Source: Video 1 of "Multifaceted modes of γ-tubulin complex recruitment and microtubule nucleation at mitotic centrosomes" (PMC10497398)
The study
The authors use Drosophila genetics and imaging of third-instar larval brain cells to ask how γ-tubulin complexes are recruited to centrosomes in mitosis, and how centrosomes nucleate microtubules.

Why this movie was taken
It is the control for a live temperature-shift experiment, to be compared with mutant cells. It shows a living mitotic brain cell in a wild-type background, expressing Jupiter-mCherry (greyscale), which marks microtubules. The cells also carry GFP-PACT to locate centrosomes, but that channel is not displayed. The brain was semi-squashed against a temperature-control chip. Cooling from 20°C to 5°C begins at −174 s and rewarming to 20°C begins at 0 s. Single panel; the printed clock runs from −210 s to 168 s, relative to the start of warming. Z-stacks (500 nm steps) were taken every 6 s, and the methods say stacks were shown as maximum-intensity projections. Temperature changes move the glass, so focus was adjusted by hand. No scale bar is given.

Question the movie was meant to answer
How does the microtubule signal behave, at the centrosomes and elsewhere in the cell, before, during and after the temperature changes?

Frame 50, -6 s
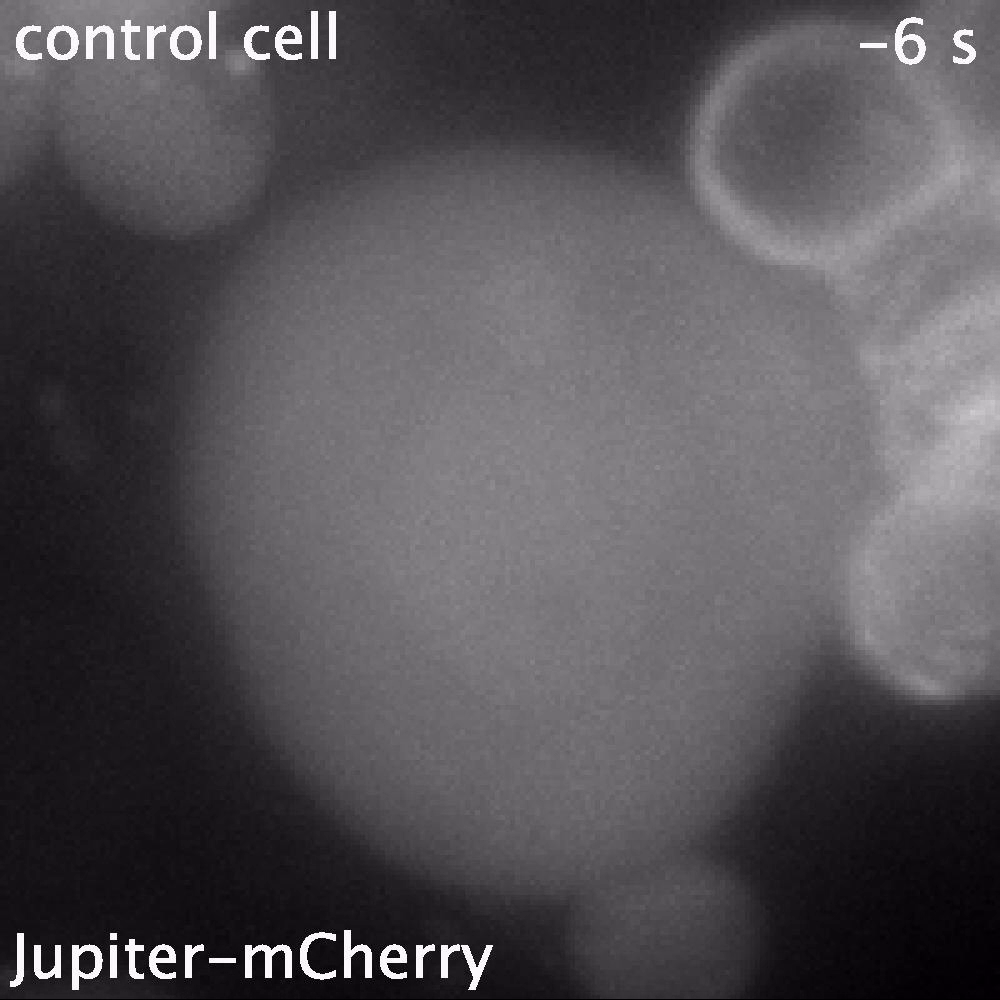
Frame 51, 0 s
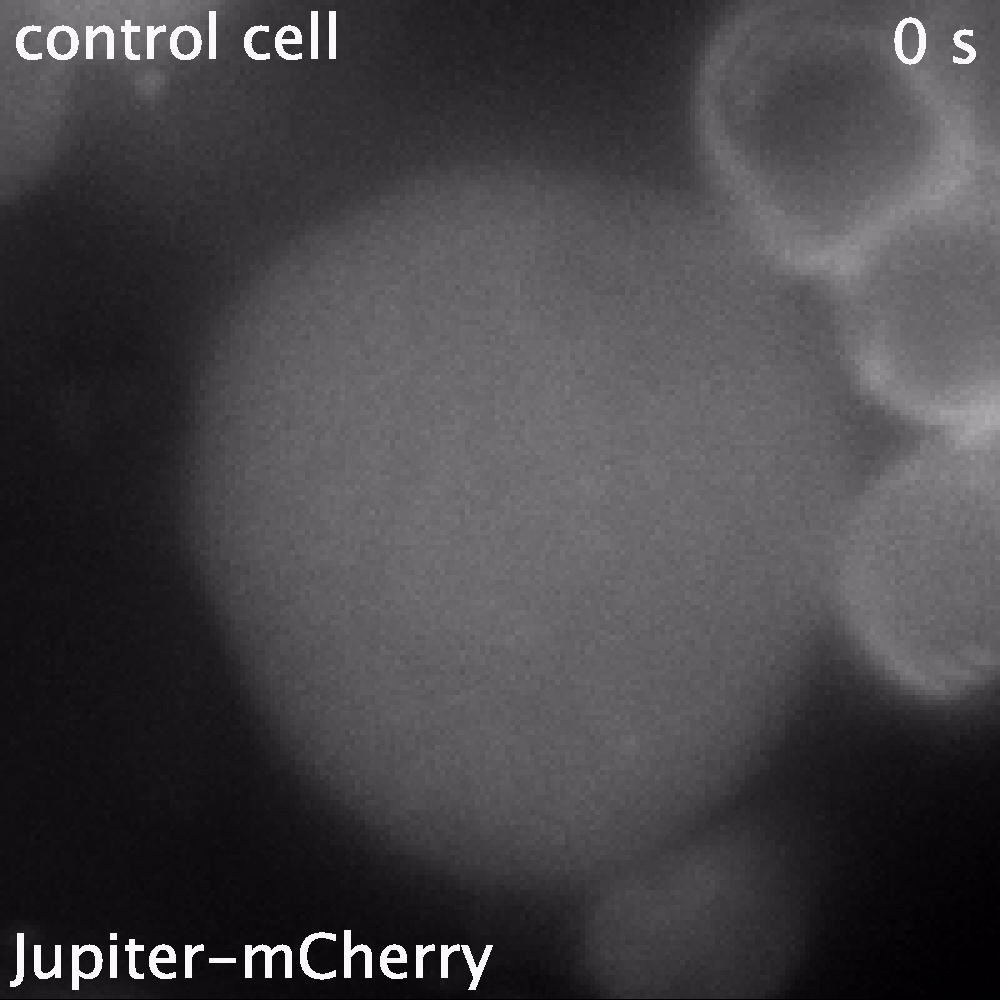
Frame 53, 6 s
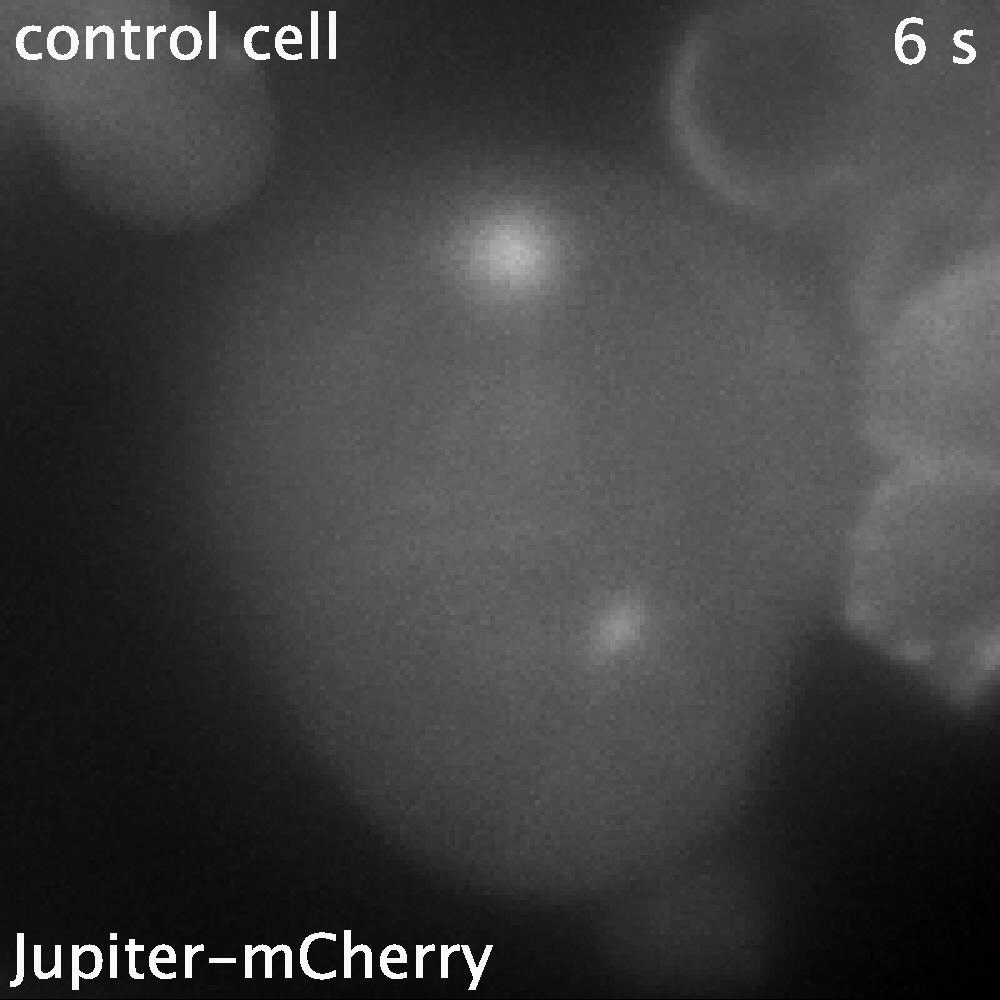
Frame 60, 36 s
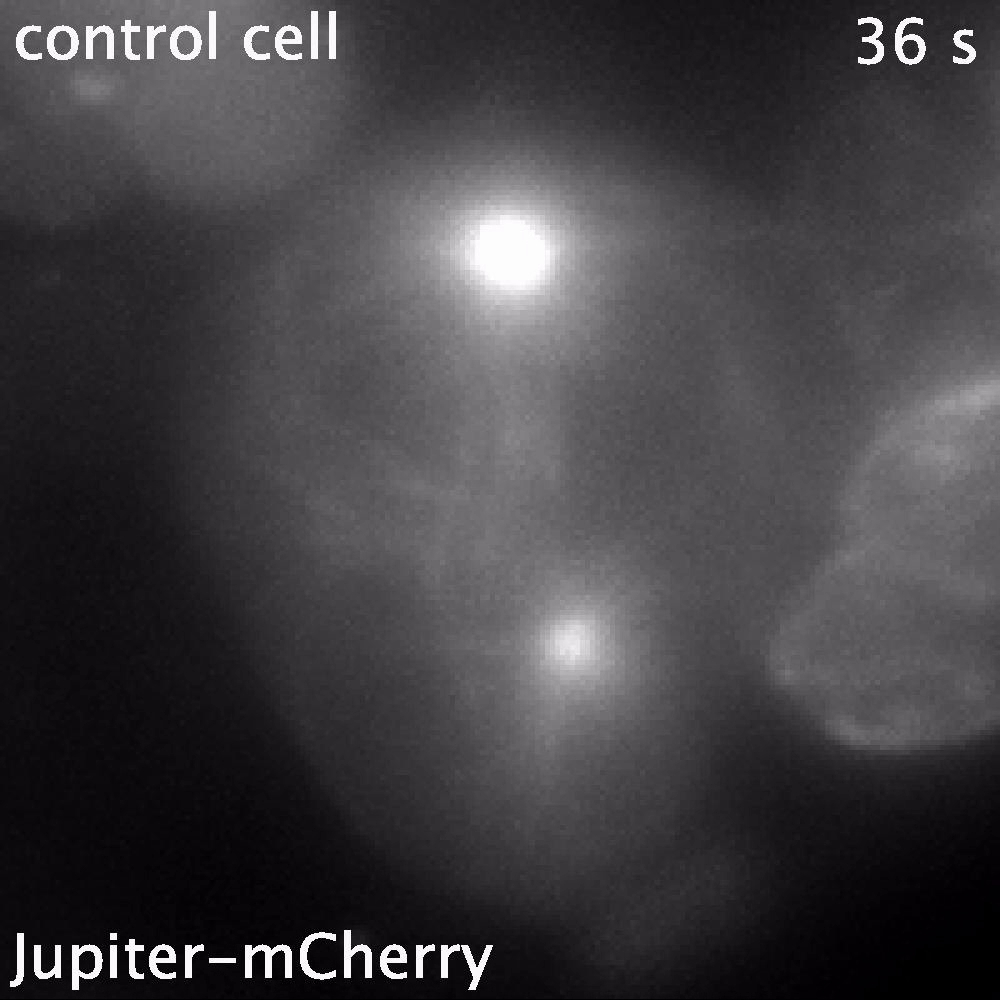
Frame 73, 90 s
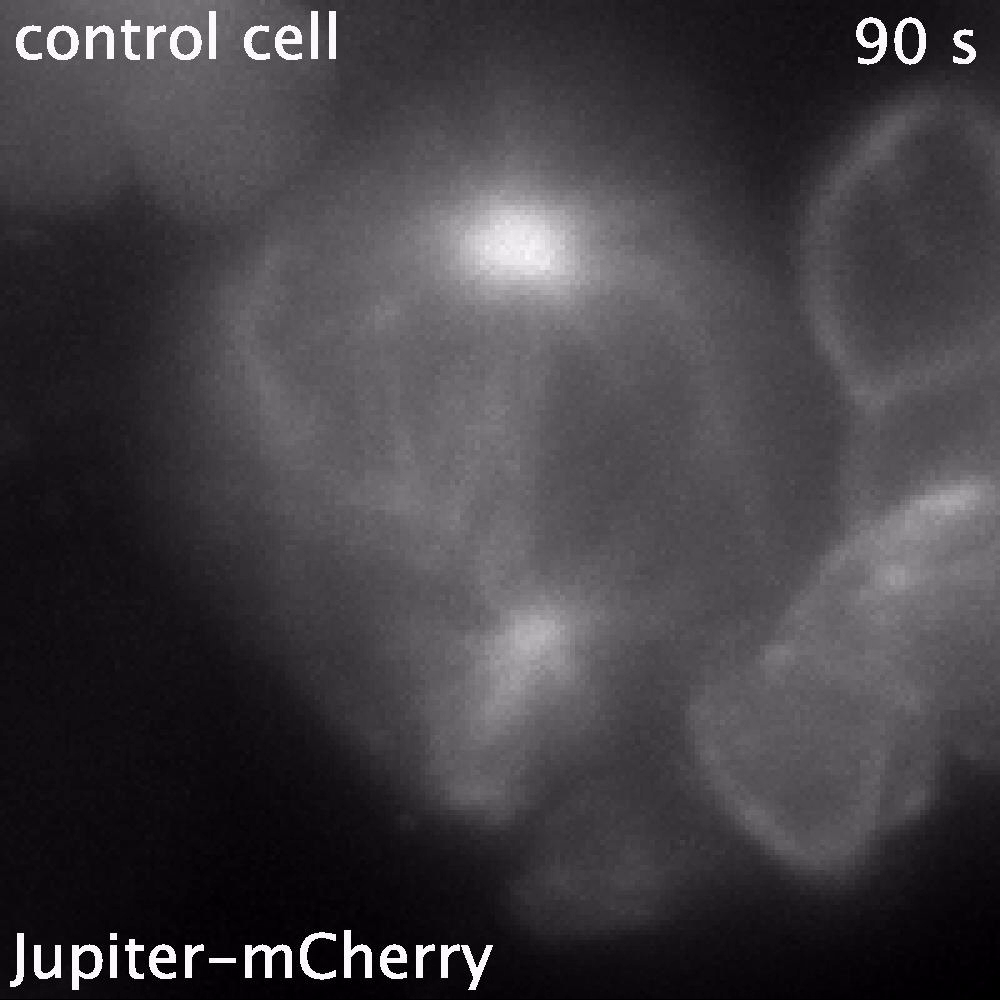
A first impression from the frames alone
Centrosomes transiently carry far more compact Jupiter signal than the pre-cooling poles. Seen: two foci appear by 6 s. The stronger one is clipped in the display from about 24 to 66 s over a much larger area than before cooling, and the weaker one becomes a compact spot brighter than its original pole. Both later flatten or splay while flank and central fibres strengthen. Inference: this may be more than simple reversal. The large free-tubulin pool, with no spindle competing for it, could let centrosomes form a temporary excess of short microtubules. Alternatively, nucleating complexes or Jupiter itself may have built up on the centrosomes in the cold. The later dimming would then be redistribution from many short to fewer long microtubules. The rise is convincing. The fall is confounded by focus drift, clipping and possible bleaching.

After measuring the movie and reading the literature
Rewarmed centrosomes briefly carry extra microtubule signal
When a chilled fly brain cell is rewarmed, its two centrosomes briefly carry more microtubule-marker signal than before cooling, up to about one and a half times, and the source paper already plots this rise and fall as an average over 12 centrosomes.

First, what speaks against a simple story. The tests that would settle cause (unclipped 3D intensity, labelled tubulin, gamma-tubulin imaging, varied cold times) cannot be run on these files. In the source paper, controls cooled for 5 min barely exceed their starting level (about 1.08). And a mutant whose centrosomes do not accumulate gamma-tubulin shows an overshoot with EB1 but not with Jupiter.

The observation itself holds. In this control cell both centrosomes (2 of 2) are absent as foci at 0 s and present at 6 s, and both become brighter in their compact core than the original poles. The integrated excess is robust at the upper one only: 1.40 times its pre-cooling value at 18-60 s, 1.18-1.55 over other discs and backgrounds, then about 0.89 by 120-138 s. The lower gains 1.44-1.60 fold in a small disc but as little as 1.01 in large ones. Clipping makes peak values lower bounds. The later fall, at least 39% at the upper pole, happens while whole-cell signal is flat, so bleaching is not its cause. Focus and geometry probably shape both curves.

The source paper already plots this. Fig. 3F averages 12 control centrosomes from 7 cells, peaks at about 1.6 at 24 s and declines to about 0.87; mutants reach about 0.65. Single traces in Fig. S2A vary, and at least three by eye lack a clear transient. The passages I read discuss speed of recovery, not the overshoot.

A second marker helps with the cause. EB1-GFP, on growing ends, exceeds its earlier level at 2-4 s in the control (2 of 2 centrosomes) and at 13-17 s at the measured pole of the mutant. That makes a Jupiter-only effect unlikely and weakens the idea that gamma-tubulin nucleators pile up in the cold. Gamma-tubulin was also similar after cold in fly embryos, and centrosomes hold no visible tubulin store.

My best explanation, an inference at about 65%, is a general regrowth burst: many microtubules start at once in a cytosol freed of its spindle, and the aster thins as a steady state returns. That free tubulin drives it is untested; work in fly embryos argued that resources are not limiting early in regrowth. Whether signal moves from short to long microtubules is likewise not shown.

The finding is real, modest in size and already in the paper's own graph; only its mechanism is open.

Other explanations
1. Gamma-tubulin nucleators build up on centrosomes in the cold: about 7%. For: Jupiter overshoot is missing in the mutant. Against: EB1 overshoots in the mutant too; gamma-tubulin-GFP was similar in cycling and cold-treated embryos (embryos, not brain cells); 5 min cold gave a smaller peak than about 3 min (weak test, since microscope and camera differed).
2. Jupiter or tubulin stored on centrosomes: about 3%. Against: no focus at 0 s; no alpha-tubulin enrichment after 40 min cold in 7 of 7 example cells of Fig. S3; EB1 overshoot in 2 of 2 EB1 movies.
3. Focus, projection or geometry as main cause of the excess: about 20%. For: glass moves at the shift, the lower focus sits about 160 px inward, lower-pole gain vanishes in large ring-corrected discs, the 42 s glitch, the 6 s dip in Video 3. Against: whole-cell signal did not rise; 12-centrosome mean agrees, though it shares the same imaging.
4. Bleaching as cause of the fall: about 2%.
5. Display rescaling: about 2%; cytosol and background do not brighten with the foci.

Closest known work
PMC10497398 (source, opened): same effect and same cell, averaged and plotted. Nothing in the observation is left as new; only an interpretation of the overshoot is.
PMC3898610 (opened in passages): nearest other paper. Same: live cold regrowth in Drosophila, centrosomes and chromatin as sources, faster astral growth when other sources are lost, similar centrosomal gamma-tubulin after cold. Differs: embryos, 90 min on ice; no before/after centrosomal overshoot in passages read.
PMC9323100 (opened in passages): S2 cells; notes centrosomes nucleate asters after cold; scores kinetochore regrowth, no overshoot kinetics found.
Other hits: abstracts only.

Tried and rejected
My first draft said the overshoot goes with gamma-tubulin-rich centrosomes. Measuring Video 4 showed an EB1 overshoot in the mutant, so that claim is narrowed to Jupiter. In Video 4 only 11-17 s values are used: at 19-23 s and some later times the search landed at its window edge, on the spindle, and the authors report focus loss at this pole after warming. Video 2's -186 to -168 s values are clipped. Bleaching rejected as cause of the fall. 28 duplicate frames removed. Disc and background varied: upper pole robust, lower not. Positive control: the same disc reads 92±8 in the cold against 725 before. Nine literature searches found no paper describing a centrosomal overshoot; search covers titles and abstracts only.

